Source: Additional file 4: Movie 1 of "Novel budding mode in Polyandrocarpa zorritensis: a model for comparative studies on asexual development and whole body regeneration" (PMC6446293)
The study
The authors collected colonies from Italian harbours, grew zooids on glass slides in sea water at 24 °C, and described the asexual life cycle using live observation, histology and electron microscopy. Zooids put out stolons, which are tubular extensions of the body along which buds can form.

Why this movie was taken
It is part of the basic description of the living stolon. It shows the tip of one stolon, a tube of epidermis covered by a thin layer of tunic, with mesenchymal cells (hemocytes) in its lumen. It is a single-panel, colour, transmitted-light view. No fluorescent marker, genetic modification or drug treatment is mentioned; wild colonies have orange stolons. The file has 100 frames of 640 by 480 pixels. Frame interval, total duration, magnification and scale are not given, and there is no printed clock, scale bar or label. The caption does not say which end in the frame is the tip.

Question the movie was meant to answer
What do the cells inside the stolon do over time; do they move, and if so where, in what direction and how steadily?

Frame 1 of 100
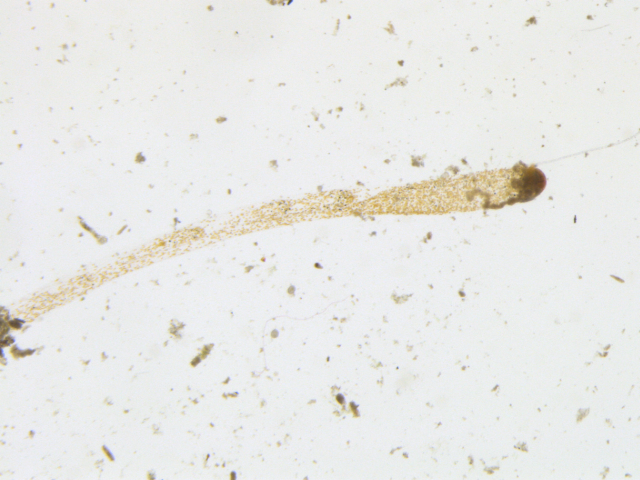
The stolon is a living extension of the zooid's body wall: an epidermal tube under thin tunic, with hemocytes suspended in the fluid of its lumen. Its blind, rounded, densely pigmented end is probably the growing tip, and the opposite end, which leaves the field, would then lead back toward the zooid. The dense cap may reflect thick or crowded epidermis, packed cells, or both, and some dark material along its edge may be debris stuck to the tunic.

In other ascidians, a tubular heart drives hemolymph through such extensions and periodically reverses its beat, so cells are carried toward the tip and then back. Contraction of the stolon wall or crawling by the cells themselves could also move them. The movie can help separate these: bulk flow should carry many cells together, while crawling should be slower and less coordinated.

At the start, the stolon is filled with naturally pigmented flecks, more crowded in the wider part behind the tip and sparser, often aligned lengthwise, farther back. Some are probably hemocytes, others pigment cells of the wall; transmitted light overlays the two. A single frame cannot show which travel, or whether fluid is flowing. Cells that change position relative to the stolon wall will identify the circulating population.

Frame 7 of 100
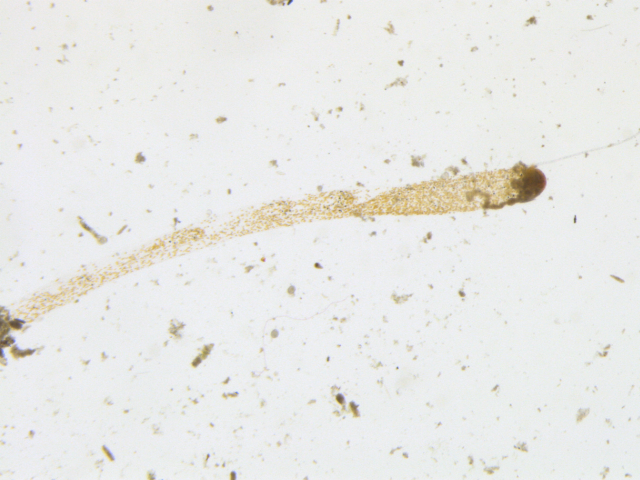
The stolon moves some of its pigmented cells toward the zooid, inside a tube whose pigmented wall pattern barely shifts. Beside the dense cluster in the narrower stretch, a compact clump, probably hemocytes in the lumen, slides zooidward by about half a tube width and begins to spread into separate flecks. A few fainter flecks near it drift the same way, and none is seen going toward the tip. Most other flecks keep their neighbours, so they probably belong to the wall or to cells held against it.

The wide region behind the tip narrows by a trace, mainly at its rear, so fluid may already be leaving it. Drift of several cells in one direction fits bulk flow better than independent crawling, but it does not say whether the zooid's heart or a slow contraction of the stolon wall drives that flow. The tip does not advance.

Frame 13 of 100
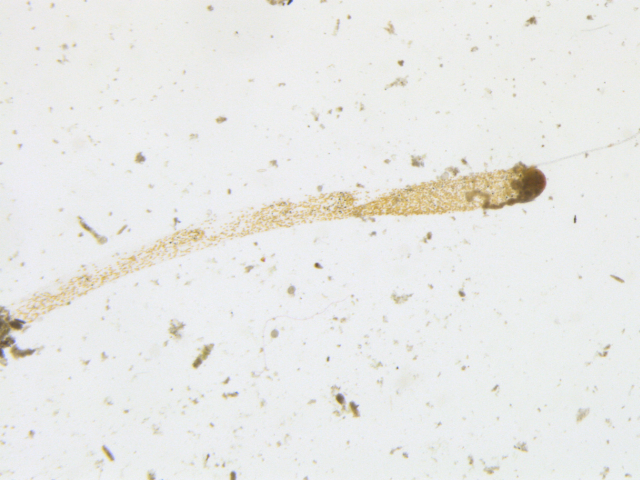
The stolon keeps sending pigmented cells toward the zooid. The clump beside the dense cluster has broken up, and flecks probably shed from it stream zooidward, the fastest covering roughly a third of a tube width per frame. Neighbouring flecks in the wall keep their places, so this is transport through the lumen and not a shift of the whole tube. Every cell that can be followed goes the same way, as expected for a hemolymph current, although only a few stand out against the wall pigment.

The wide region behind the tip is meanwhile narrowing slowly, by about 5% since the start, and its rear end more. Outflow of cells together with a shrinking blind end suggests that this stretch is emptying toward the zooid. Falling pressure from the heart's side or a slow squeeze by the epidermal wall could both do this. The tip does not advance.

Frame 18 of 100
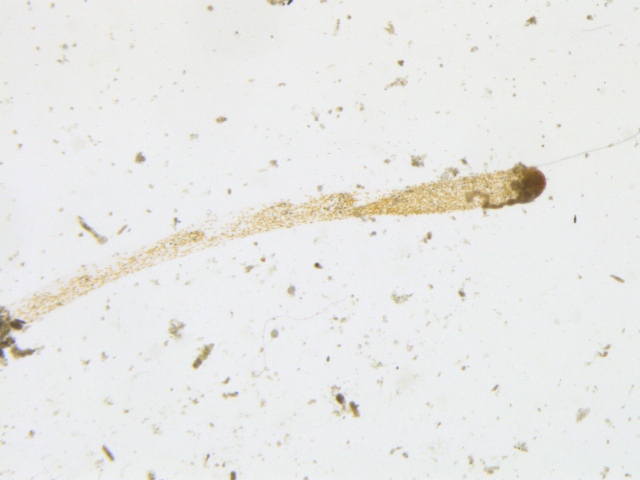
The stolon is slowly emptying at its blind end. The wide region behind the tip has narrowed by about 9% since the start, and its rear crowds into an oblique wedge as the same pigment is packed into less width. The middle stretch has only begun to narrow, so the condensation seems to start near the tip and spread toward the zooid.

The zooidward stream from the broken clump is now petering out, and few moving cells stand out. The wall flecks shift mainly sideways, together, which fits pigment carried by a tube that is closing down. Lower lumen pressure and slow wall contraction remain equally possible. The tip does not advance.

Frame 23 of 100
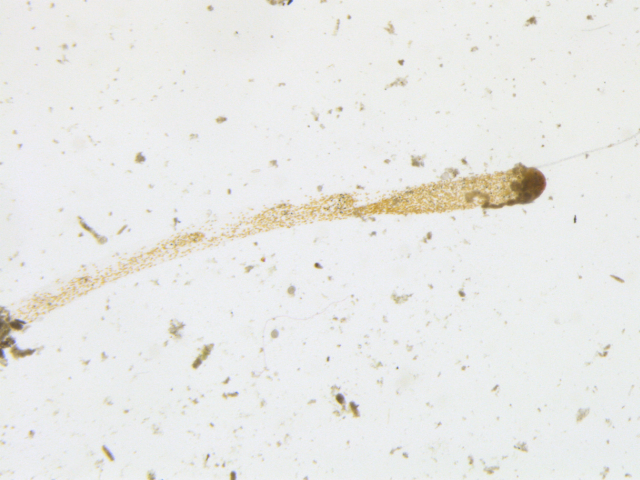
The stolon continues to condense, and the narrowing now includes the middle stretch. The wide region behind the tip is about 13% narrower than at the start, and pigmented flecks between the denser clusters draw together sideways and leave paler gaps. The total pigment there hardly changes, so the wall and its cells are being gathered more than lost.

No free cell can be followed in this interval, so continued outflow of hemolymph toward the zooid is inferred from the narrowing tube and from the zooidward cells seen earlier. A blind-ended tube that loses width without growing longer must pass fluid back toward the zooid, whether the wall slackens or squeezes. The tip does not advance.

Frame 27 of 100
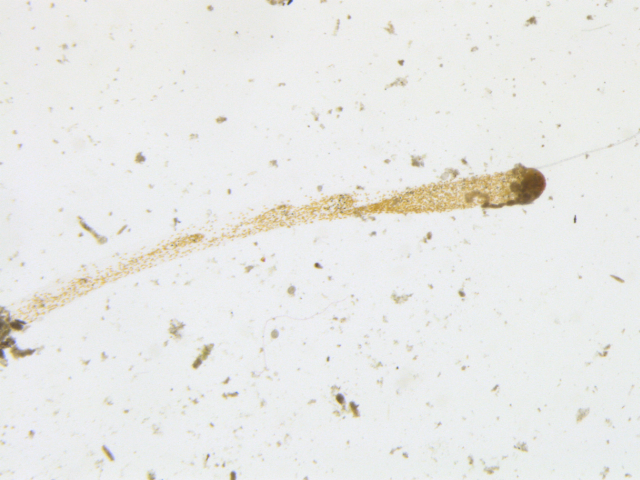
The stolon's condensation is now plain in the sparser stretch as well. Flecks around the middle cluster draw into a slimmer band, and the cluster nearer the zooid starts to close up too. The wide region behind the tip has lost about a sixth of its starting width, so the blind end and the tube behind it are emptying together, the wide end having started first.

The flecks keep their neighbours while the band narrows, which fits pigment in or held against an epidermal wall that is folding or contracting. Free hemocytes probably leave with the fluid, but none can be followed here, so their direction rests on the zooidward drift seen earlier. The tip does not advance.

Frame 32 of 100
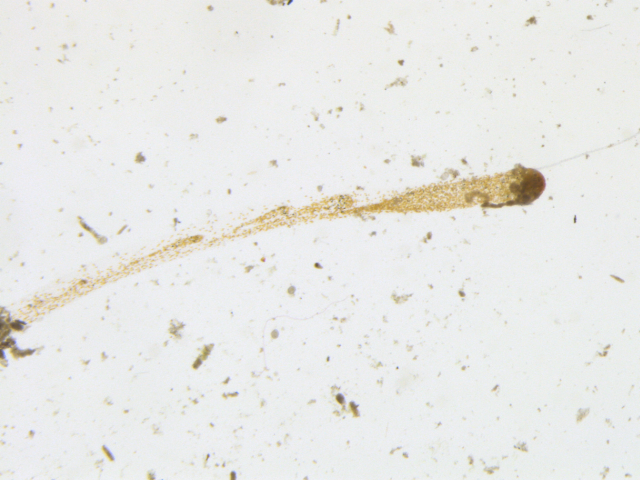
The stolon's tube keeps closing down. Its pigmented cells gather into narrower, more lengthwise streaks with paler gaps between them, the middle cluster becomes slimmer, and the wide region behind the tip is now about a fifth narrower than at the start. The change builds steadily without pulses.

Two processes could produce it. The epidermal tube may slacken and crease as hemolymph drains, or its wall may contract slowly and press the fluid out. Blind-ended vessels in the colonial ascidian Botryllus constrict and dilate slowly by themselves, at about 0.01 Hz (PMC9720745), so a wall contraction is realistic.

A faint pigmented clump just behind the wide region has begun to move toward the zooid, so at least some cells are still leaving the tip side. The tip does not advance.

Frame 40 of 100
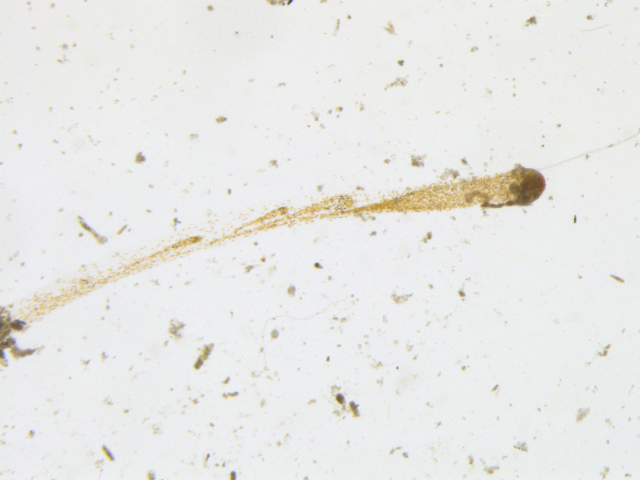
The stolon has reached its most condensed state. The middle stretch has split into slim strands with a pale gap, a dark oblique wedge fills the rear of the wide region, and that region is about 23% narrower than at the start. Most of the narrowing was complete a few frames ago, so outflow has probably nearly stopped.

A pigmented clump travelled zooidward through the lumen during this interval, from just behind the wide region into the middle stretch, a distance of about two tube widths, and slowed as it went. Its slowing as the tube stops narrowing ties the cell movement to the emptying of the tube. Scattered flecks outside the strands stay still, so they are probably held in the outer wall or tunic.

Draining by a fall in hemolymph pressure and a slow wall contraction would both carry cells this way. The tip neither advances nor gathers cells.

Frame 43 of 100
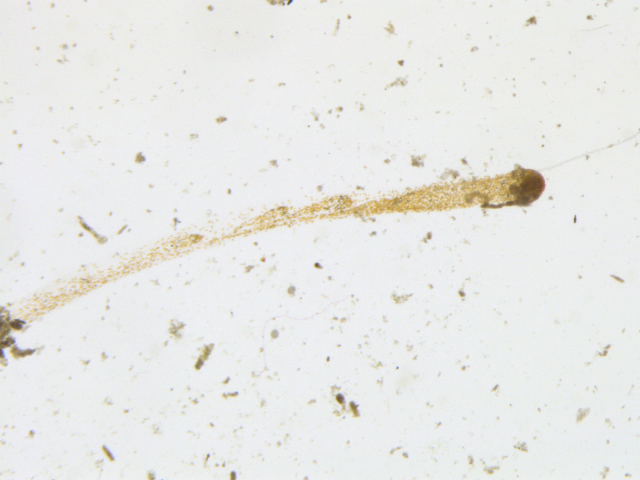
The stolon is now reopening from the zooid side: the pigmented strands that took more than thirty frames to condense begin to spread within about three. The dense cluster nearest the zooid has regained well over half its lost width, the slim streak behind it opens into a broad band of separate flecks, and the middle strands start to widen. The oblique wedge at the rear of the wide region is just loosening, while the blind end is still at its narrowest. That order points to hemolymph entering from the zooid side and moving tipward. The wall itself moves too much here for free cells to be followed reliably.

The flecks spread sideways and keep their neighbours, as expected of pigment in or held against a wall that unfolds. A surge from the zooid's heart could refill the tube; tunicate hearts reverse direction every few minutes (PMC5160921). Relaxation of a wall contraction could look similar. The gradual condensation before it now looks like half of a reversible cycle. The tip does not advance.

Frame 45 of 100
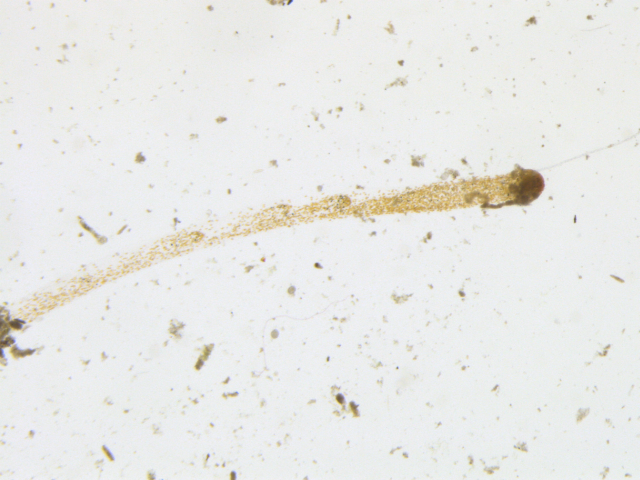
The stolon's refilling now reaches the rear of the wide region, so a filling front is travelling from the zooid side tipward. The cluster nearest the zooid has opened almost completely, the middle strands merge into a broader band, and the oblique wedge breaks up into separate flecks. The part of the wide region next to the cap has not yet widened, and the cap even draws back by a trace while the tube behind it fills.

The pigmented cells spread mainly sideways, with no pile-up at the tip. That fits hemolymph inflating the lumen and smoothing the epidermal wall, with free hemocytes probably carried in but not resolvable while the wall moves. A lag of a few frames between base and tip would fit fluid pushed along a soft tube, or a relaxation of the wall spreading tipward. The tip does not advance.

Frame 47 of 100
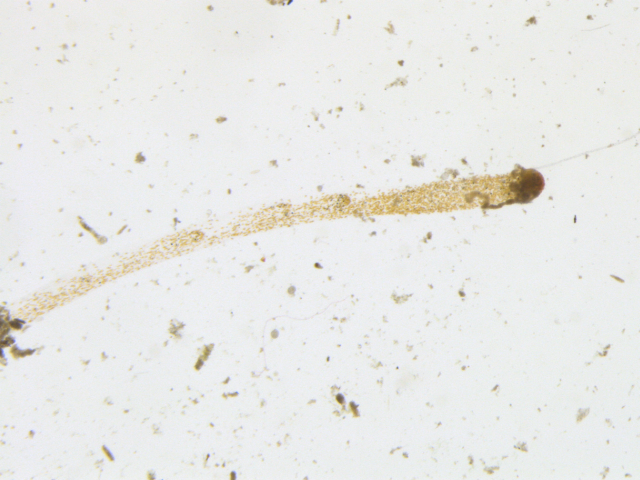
The stolon's filling front has now crossed the rear half of the wide region and reaches the cap. The last dense oblique band opens into separate, evenly spaced flecks, and the tube next to the cap begins to widen. The cap moves with it: its flank swings outward and pigment just behind it shifts a short way tipward. Hemolymph is probably inflating the blind end last, because it lies farthest from the zooid.

The sequence from zooid side to tip supports a pressure change travelling tipward, though a relaxation of the wall could travel the same way. The stretch nearest the zooid holds its width, and the middle stretch is still opening slightly, so nothing drains behind the front. No pigmented hemocytes visibly pile up at the tip, and the movement of the cap is distension, not elongation.

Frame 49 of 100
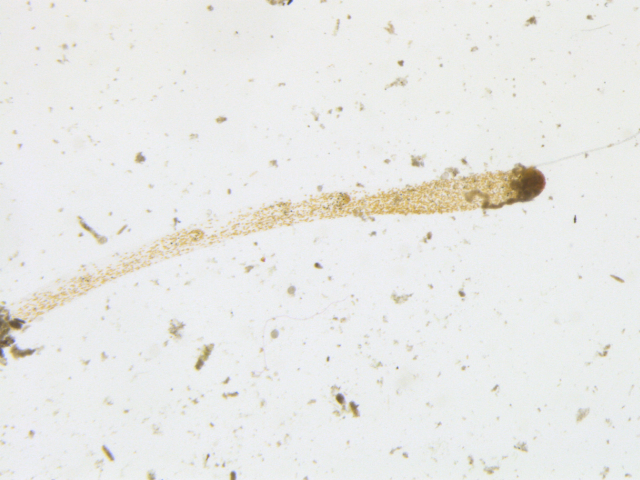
The wide region behind the tip is inflating quickly and has regained more than half of its lost width. Its pigmented cells separate more evenly right up to the dark cap, with pale gaps replacing the last crowding along one flank. The cap's edge moves outward again by a trace and its flank rises, which restores the small retraction seen as the front arrived, so this is distension and not growth.

The tube nearer the zooid keeps the width it has regained. The whole visible stolon is therefore filling in sequence, and fluid is not merely being shifted from base to tip. Hemolymph entering from the zooid would do this, as would a wall that relaxes progressively toward the tip. No free cell can be followed while the wall moves this fast.

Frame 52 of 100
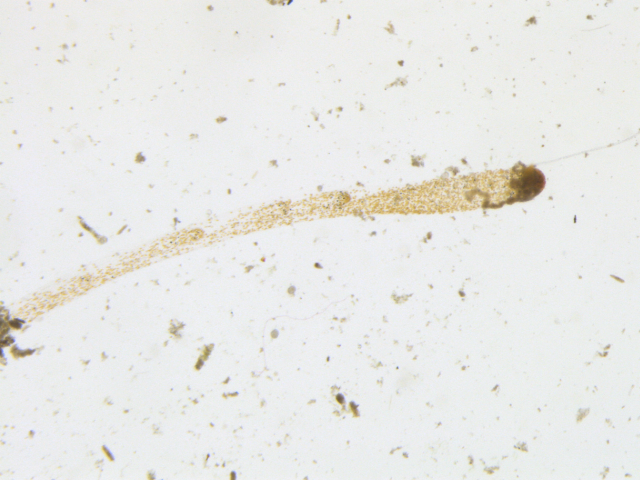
The stolon's refilling is slowing but not quite finished. The wide region behind the tip is still widening a little, most clearly beside the cap, and is now close to its width at the start of the movie. Its pigmented cells are evenly spread, and no strand or wedge re-forms. Hemolymph pressure in the blind end is probably approaching its maximum, so inflow meets a wall that stretches less.

Toward the zooid the flecks keep their lengthwise alignment and the tube keeps its width, so that stretch is already near steady. The whole reopening has taken about a dozen frames, roughly a third of the time the condensation took. The cap settles without advancing, and no pigmented hemocytes collect at the tip.

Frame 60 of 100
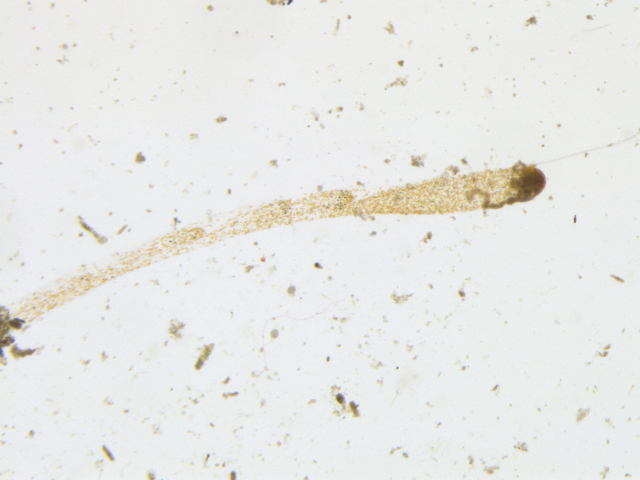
The stolon, now almost fully inflated, carries free hemocytes toward the tip. In the middle stretch and in the stretch nearest the zooid, several faint pigmented cells slide tipward past wall flecks that stay put, and one or two do so within the wide region. Most move only one to four cell-sized steps in as many frames. Nearly every cell that can be followed moves tipward, so this is a current in the lumen and not independent crawling.

The wide region gains only a last few percent of width, so inflow has become slow, which fits the late phase of filling a blind-ended tube. The cluster behind the wide region keeps its specks in roughly the same places, so it is probably wall pigment or cells lodged against the wall. The source of the flow stays out of view: the zooid's heart or a relaxing wall could both draw hemolymph in. The tip does not advance.

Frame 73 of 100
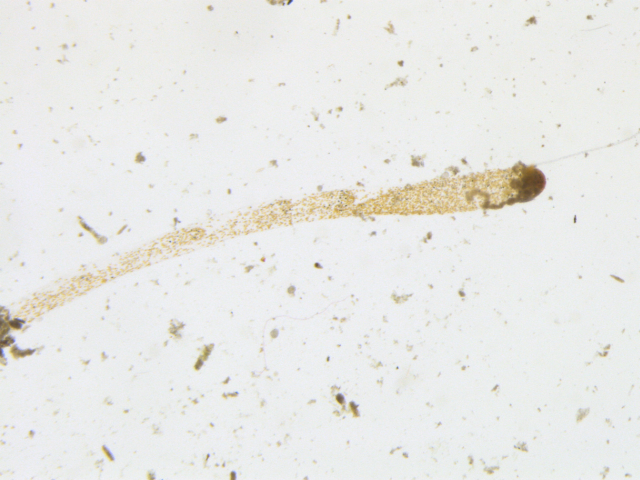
The stolon's internal current has reversed. The hemocytes that were drifting tipward slowed and stopped, and about midway through this interval the same cells in the middle and zooid-side stretches began to move back toward the zooid, past wall flecks that stayed in place. The turn came while the tube was at its widest, as expected when inflow ends and outflow begins.

The inflated state lasted about as long as the reopening and its slow finish together, and less than the first condensation. It is now ending: the rear of the wide region has begun to crowd slightly, although most of the tube is still full. Reversal of the zooid's heartbeat would turn the current this way, since in Corella flow throughout the body reverses with the heart every few minutes (PMC5160921). The onset of a slow wall contraction would also do it. The tip neither advances nor visibly gathers cells.

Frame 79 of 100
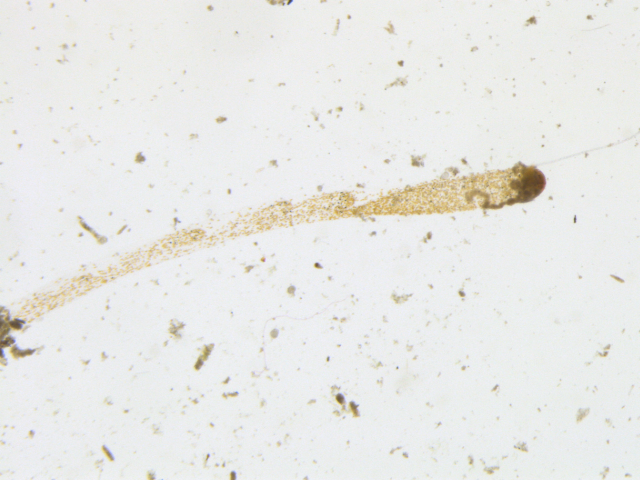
The stolon is draining again. The wide region behind the tip has lost about 5% of its width, the tube beside the cap a little less, and at its rear pigmented cells crowd into a darker oblique wedge. The middle stretch and the cluster nearer the zooid have hardly narrowed yet. As in the first condensation, the change begins at the tip side and is slow.

Hemocytes continue to move zooidward: a small clump slides out of the cluster nearer the zooid and away from the tip, and no followed cell goes the other way. Outflow of cells and narrowing of the blind end together indicate hemolymph leaving toward the zooid. Falling pressure would let the wall crease, and a slow wall contraction would press the fluid out; both fit. The tip does not advance.

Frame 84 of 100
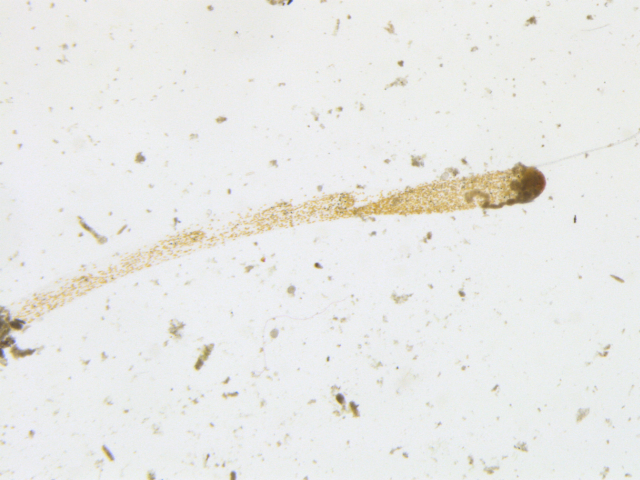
The stolon's drainage continues and has spread zooidward. The wide region is about 10% narrower than when full, the oblique wedge at its rear darkens, and the middle stretch now narrows as well, its flecks drawing into finer lengthwise streaks. The cluster nearer the zooid is only beginning to close.

The few free hemocytes that can be followed drift toward the zooid, more slowly than the fastest cells seen early in the movie. Wall flecks move sideways together and keep their neighbours, so most of the visible pigment is carried by the closing wall and not by the current. Falling lumen pressure and slow wall contraction remain the two explanations. The tip does not advance.

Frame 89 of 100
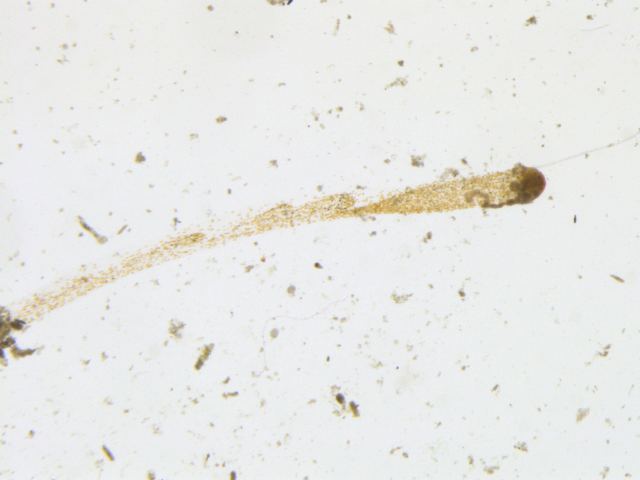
The stolon keeps condensing gradually, and the second drainage now involves its whole visible length beyond the zooid-side stretch. The wide region is about 15% narrower than when full, the tube beside the cap has narrowed too, and pigmented cells pack more tightly into the oblique wedge. The middle band and the cluster nearer the zooid draw out into lengthwise streaks. These changes appear in the same places and in the same order as during the first condensation, so the tube is probably closing along preferred folds. A slow wall contraction recurring at the same sites would look similar.

The recurrence makes a repeating process likelier than one isolated event, but no second refilling has appeared, so a regular rhythm is unproven. Free hemocytes that can be followed still drift zooidward, in step with the narrowing. The tip does not advance.

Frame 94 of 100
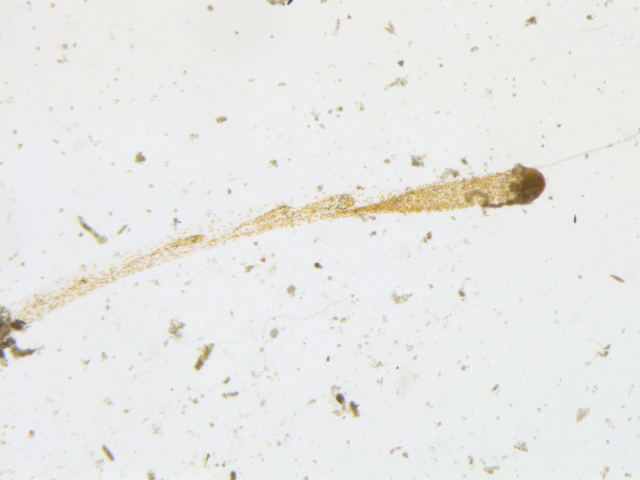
The stolon's second condensation is now clear from the middle stretch to the cap. Pigmented cells gather into slim lengthwise strands in the cluster nearer the zooid and in the middle band, the oblique wedge darkens and sharpens, and the wide region is about a fifth narrower than when full. The change builds steadily, without pulses, and closely repeats the pattern seen before the quick refilling.

Scattered flecks stay along the flank outside the strands, so the tube is probably not shrinking uniformly: the pigmented wall may be drawing inward beneath its tunic and leaving some cells outside. Few free hemocytes stand out, and those that do creep zooidward, so outflow is probably slowing.

Two slow condensations with one fast refilling between them favour a repeating process. In Botryllus, the blind-ended vessels dilate and constrict slowly by themselves (PMC9720745), so a contractile wall is as plausible as heartbeat reversal. The tip does not advance.

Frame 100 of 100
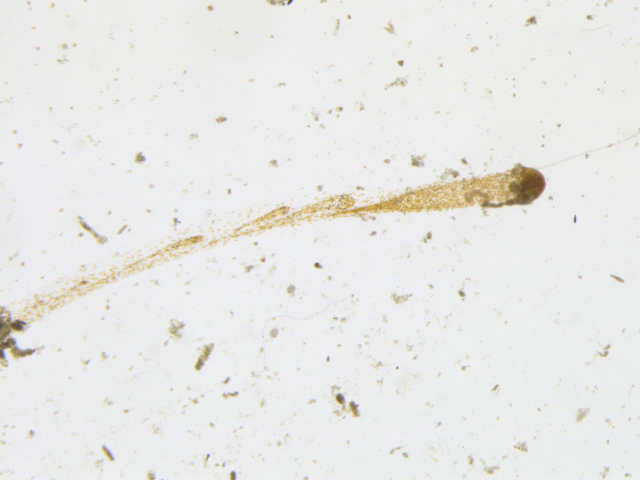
The stolon ends the movie almost as condensed as it was before the refilling. The middle strands are narrow with a wide pale gap between them, the oblique wedge tapers to a sharp point, and the wide region, nearly a quarter narrower than when full, has matched its earlier minimum. Narrowing is levelling off and no refilling begins, so the movie captures one fast refilling between two slow condensations.

Many individual flecks return to the places they held in the first condensed state, most clearly from the cluster nearer the zooid to the tip. Cells carried freely by the current would have been shuffled by the intervening filling, so most of this pigment must be in the wall or lodged against it. The free hemocytes are a minority seen moving past it: toward the zooid while the tube empties, and toward the tip late in filling.

Falling hemolymph pressure and slow wall contraction both remain possible drivers. The tip has not advanced.

